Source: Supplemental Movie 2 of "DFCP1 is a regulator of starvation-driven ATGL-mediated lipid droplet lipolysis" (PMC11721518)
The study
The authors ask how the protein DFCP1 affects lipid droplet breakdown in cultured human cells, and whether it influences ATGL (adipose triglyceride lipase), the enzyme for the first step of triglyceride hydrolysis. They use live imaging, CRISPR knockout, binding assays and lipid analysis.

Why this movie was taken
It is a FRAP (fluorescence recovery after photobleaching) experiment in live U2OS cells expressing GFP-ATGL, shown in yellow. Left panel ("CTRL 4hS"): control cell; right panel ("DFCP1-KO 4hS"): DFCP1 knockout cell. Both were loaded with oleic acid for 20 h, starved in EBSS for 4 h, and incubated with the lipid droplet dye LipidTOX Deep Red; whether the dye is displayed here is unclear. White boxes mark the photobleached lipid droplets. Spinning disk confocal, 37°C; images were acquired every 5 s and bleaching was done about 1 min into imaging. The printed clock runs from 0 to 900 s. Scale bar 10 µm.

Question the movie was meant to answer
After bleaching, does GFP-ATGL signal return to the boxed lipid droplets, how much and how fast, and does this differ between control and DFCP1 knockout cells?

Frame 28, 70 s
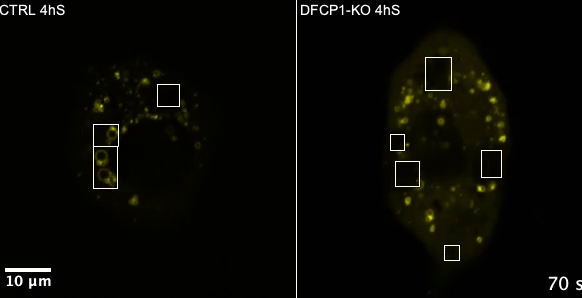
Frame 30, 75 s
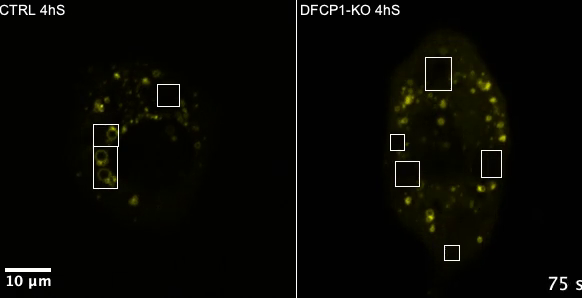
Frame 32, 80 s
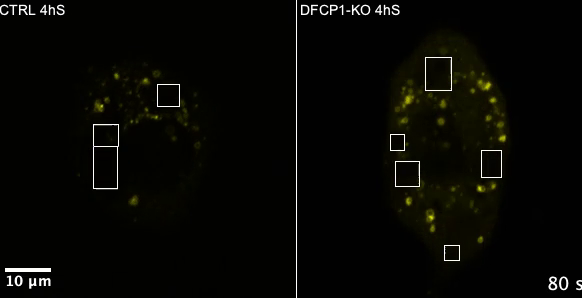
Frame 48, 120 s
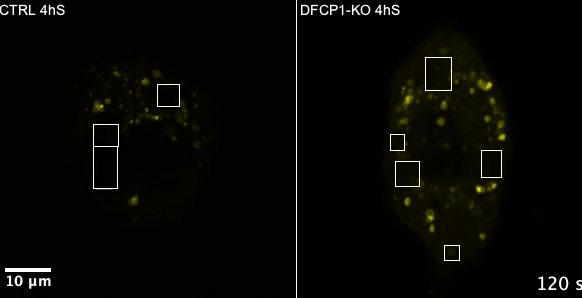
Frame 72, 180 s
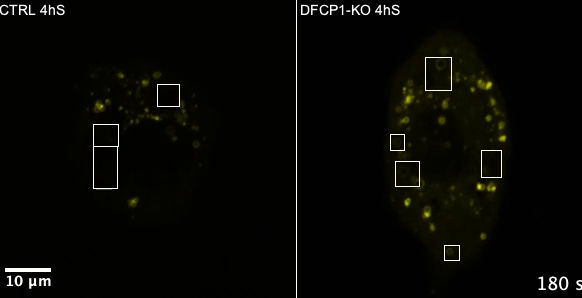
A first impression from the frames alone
Bleached droplets take fluorescent ATGL back in the knockout but barely in the control, and a larger soluble pool alone may not explain it. Seen: the knockout's boxed sites go dark at 70 s, show first rims or spots by 120 s and rings in all five boxes by 295 s. The control forms no clear boxed ring through 900 s, although its unboxed droplets stay labelled. Established: in simple binding-limited FRAP at steady state, the fractional recovery rate follows the off-rate, not the amount of free protein. The size and bleached fraction of the free pool mainly set the ceiling. Inference: the control's lipase may leave droplets more slowly, so DFCP1 may hold ATGL or block its exchange. The caveat is serious, because the control's thin soluble pool was also depleted, so its ceiling may simply have been very low. Site saturation in the knockout could also break the simple model. There is one cell per genotype.

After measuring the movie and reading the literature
Lipase returns to knockout droplets, scarcely to control
After bleaching, the fat-digesting enzyme ATGL returned to five of seven measured fat droplets in one cell lacking DFCP1 but only by a few percent to three droplets in one control cell, as the source paper already reports; what makes the difference is not settled by the movie.

The movie cannot say why control and knockout differ: there is one cell of each, they are not matched for soluble enzyme, and the one internal test of a simple off-rate difference came out against it.

What is seen is clear. Lipid droplets carry the lipase ATGL on their surface. After bleaching, five of seven measured knockout droplets regain 31-43% of their GFP-ATGL by the end, and two regain only 7-8%; three of three control droplets regain 1.5-6.5%. Other intensity measures keep this order, except that one drifting knockout ring falls to 15% under one measure; control values span 0-11% and the two poor knockout droplets 6-9%, so these overlap. The first reader's 'all boxed droplets' is therefore too wide. A faint control ring does return in the paper's figure, though the compressed movie nearly loses it.

The bleach removed much of the free enzyme in both cells: 42% of cytosol signal remains at the end in the knockout, 35% in the control. Against that ceiling the five rings refill completely (0.94-1.44) and the control reaches 0.04-0.25, or 0.50 in the worst background case. Under simple exchange, pool depletion alone does not explain the contrast. This supports the reader's argument for these cells, with the warning that the control cytosol is only one to three grey levels above background.

But if knockout droplets all exchanged like those rings, the unbleached ones should have faded to about half. They kept 86-92%. Droplets must differ, or some refilling is new recruitment. The source of the difference may also be expression: recovery is lower where bound enzyme outweighs free enzyme, even among the 13 DFCP1-containing boxes (rank correlation -0.57, p=0.04, boxes not independent). Against that, wild-type DFCP1 gives lower recovery than the KA mutant in the rescue movie, and fed knockout exceeds fed control in two of three boxes. A rich cytosol may itself follow from weaker holding on droplets.

The paper already reports the result: 18% against 51%, rescue, and a tether, with these very cells in Fig. 4A,B. Its free-plateau fits give no difference in starved slow rates; the rate claim needs a fixed plateau. I found no pool correction in the Methods passages read, though whole-image correction is known (PMC4446327).

Left over are two slow droplets in one knockout cell. Cytosol near them refilled, and one keeps its lipid dye, so supply and loss of that droplet are unlikely reasons; photodamage and focus are not excluded.

Verdict: observation confirmed, interpretation partly supported, already in the source paper.

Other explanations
1. Expression or free-pool confound as the main cause, about 30%. FOR: prebleach ring:cytosol is 15-18 in control against 3-4.5 in knockout. Recovery falls as bound:free rises in 23 active-ATGL boxes/droplets from three movies (Spearman -0.57, p=0.005), in the 13 DFCP1-containing ones (-0.57, p=0.04), and by panel median (-0.77, n=6, p=0.07). Boxes share cells and some values include cytosol, so p is optimistic. Fed control boxes with more cytosol reach 0.27-0.43, which partly meets the first reader's own refutation test. AGAINST: the gap remains after pool correction; bound:free may itself result from DFCP1 binding.
2. Net recruitment to unoccupied or new sites rather than exchange, about 25% as a contributor (not exclusive of the others). FOR: little loss from unboxed droplets and recovery/ceiling above 1. AGAINST: fairly steady prebleach ring signal.
3. Display floor and compression: partly true, since Fig. 4A shows a faint control ring, but it does not remove the difference.
4. Focus loss or droplets leaving: unlikely for the control droplets and for the poor droplet in the top knockout box, which keep LipidTOX; not resolved for the other poor droplet.

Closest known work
Nearest: PMC11721518 (opened), the source: same cells, same result, same tether explanation. Left as new: only the pool-corrected reading, the unboxed-droplet test and the two poor knockout droplets. PMC4446327 (opened at search words): whole-image normalisation corrects for deliberate-bleach loss; general FRAP method, not ATGL. PMC9881219 (opened at search words): DFCP1 NTPase and droplets; no FRAP match. PMC9818421 (opened at search words): PNPLA3 competes with ATGL via perilipin 5; no FRAP match. PMC5832925 (abstract only): HILPDA inhibits ATGL. The source's reference 31, on activated ATGL exchanging faster, was not opened.

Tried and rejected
Fixed apertures mis-scored moving droplets and cytosol holes; replaced by windows chosen to contain each ring's path. Per-droplet tracking of unboxed droplets jumped between neighbours and gave medians of 0.97 (knockout) and 1.33 (control) at the end; I used the summed mask. Two lipase-dead control boxes had a mis-detected bleach time and were dropped; the control upper-box mean was contaminated by a box line. A correlation over all 31 boxes including lipase-dead ones (-0.43) is not used because it mixes enzymes.

